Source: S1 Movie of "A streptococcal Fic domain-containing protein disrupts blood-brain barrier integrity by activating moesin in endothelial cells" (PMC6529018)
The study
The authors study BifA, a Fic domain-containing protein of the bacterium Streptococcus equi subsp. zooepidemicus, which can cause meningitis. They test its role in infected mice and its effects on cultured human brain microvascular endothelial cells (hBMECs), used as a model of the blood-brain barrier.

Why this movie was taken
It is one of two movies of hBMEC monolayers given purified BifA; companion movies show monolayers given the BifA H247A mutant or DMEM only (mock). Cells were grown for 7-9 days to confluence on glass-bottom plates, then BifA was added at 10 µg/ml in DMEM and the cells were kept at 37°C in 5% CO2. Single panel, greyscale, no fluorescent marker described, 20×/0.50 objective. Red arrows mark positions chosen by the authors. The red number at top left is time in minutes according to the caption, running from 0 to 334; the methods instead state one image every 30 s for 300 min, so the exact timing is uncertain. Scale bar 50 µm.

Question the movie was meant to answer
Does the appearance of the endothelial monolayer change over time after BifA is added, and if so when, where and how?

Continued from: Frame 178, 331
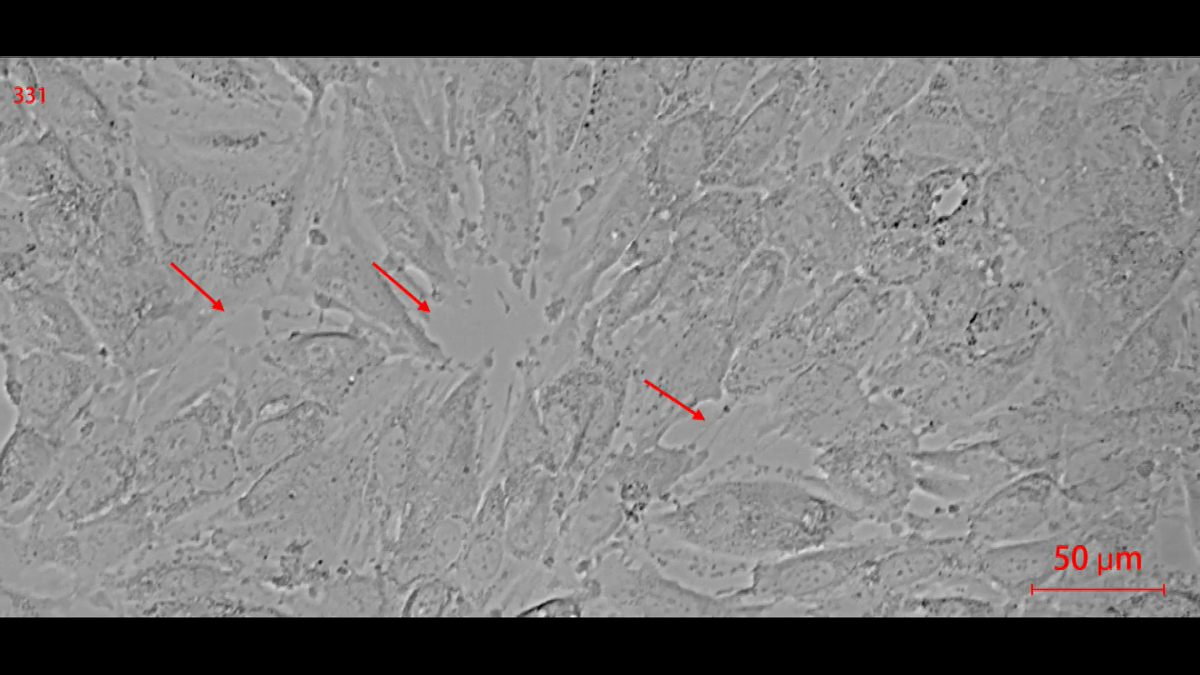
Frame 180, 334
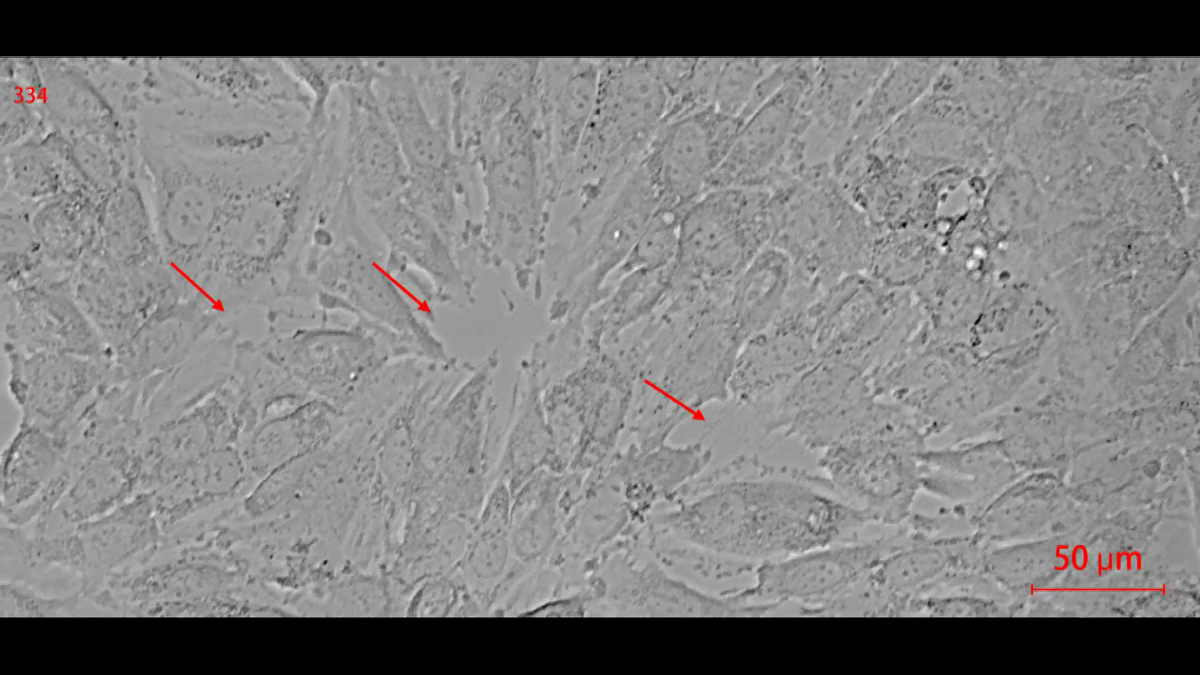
The monolayer ends the movie with its middle opening still unfilled, while a cluster of blebs or cell fragments rounds up where the small refractile cell broke down. The indistinct fragments of clock 331 become several bright spheres a few micrometres wide by 332, and these rearrange into a tighter cluster by 334. Such fast budding and shuffling fits apoptotic bodies or blebs from a dying cell. My statement that the cell was gone was therefore perhaps too final, though a neighbour could be blebbing instead. The smooth oval area beside them persists, gap or vacuole still undecided.

The rim at the middle arrow neither closes nor clearly widens. The lens-shaped cell beside the left patch keeps its heavy dark edge, so its contraction has lasted at least these minutes. Fine streaks still cross the lower site.

Over the whole movie, this layer shows delayed, local and partly reversible retraction, one durable opening, a probable second one near the lower arrow and probably one cell death, without general collapse. This could be delayed BifA action on tension or adhesion, but only the mutant and mock movies can attribute it.

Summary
Brain endothelial cells form a barrier by balancing actomyosin pull against adhesion to neighbours and substrate. With BifA present, this layer stays continuous at first. By clock 34 a granule-rich cell has shortened, and by about clock 50 it has pulled off a neighbour, leaving a probable retraction fibre. At the middle arrow, where converging cells probably already strained the layer, a smooth patch at 34 is covered again by about 43. Tapering tips then withdraw, mostly between clock 80 and 105, leaving a bare-looking space of about 650–700 µm² with a ragged, spiked rim. It widens to about 900–1,000 µm² by 187. Cells then push back: flaps from below after about 189, a curled lip at about 209–222, and a thin sheet from above at about 233–250. None closes the space, and it is open at 334. Beside the lower arrow a granular cell gathers in, and smooth areas spread next to it from about clock 200. Some other cells shorten and later respread, so contraction is partly reversible. One small cell rounds by about 185 and collapses at 316–325. BifA may shift the balance toward tension, but no molecular step is visible here.

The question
The movie answers yes, with limits: the monolayer's appearance changes late, locally and partly reversibly. The middle arrow gives the strongest evidence. At the lower arrow a second opening is likely by about 280, although fine streaks suggest some cytoplasm remains. The left arrow keeps only a small smooth patch that processes repeatedly enter. The companion movies favour a BifA effect: the second BifA layer, a different field, also develops a lasting smooth opening, about 300–350 µm² from about clock 82, while I saw no comparable spike-rimmed opening in the H247A or mock layers. The comparison is thin. The two H247A movies largely show the same field, one mock layer also has smooth patches up to about 470 µm², and cells there look less evenly spread. Unlabelled contrast cannot show junction loss or leakage, and focus varies.

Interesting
First, the durable opening forms where elongated cells already converged, and one in the second BifA movie also forms where processes met at a point, so pre-existing tension may choose where a barrier fails. I am moderately confident, but that is two sites. Traction-force mapping before BifA, across many fields, with and without a myosin inhibitor, would test this.

Second, cells at the opening try to cover it several times and fail. In other endothelia, lamellipodia close thrombin-induced gaps (PMC4320108) and recovery within about an hour needs Rac1 (PMC4254100), whereas this opening lasts about four hours. BifA may let protrusion start but not stabilise. Confidence is moderate for the failed refilling and low for the cause. A membrane label with Rac and RhoA biosensors, compared with H247A, would test it.

Third, a cell beside the granule-rich cell rounds and apparently fragments, and another at the lower edge blebs from about 269 to 293 and then contracts. Rounded and blebbing cells also appear in the mock layers, so I would not credit BifA with this. Caspase and membrane-integrity dyes, with counts across BifA, mutant and mock layers, would test it.

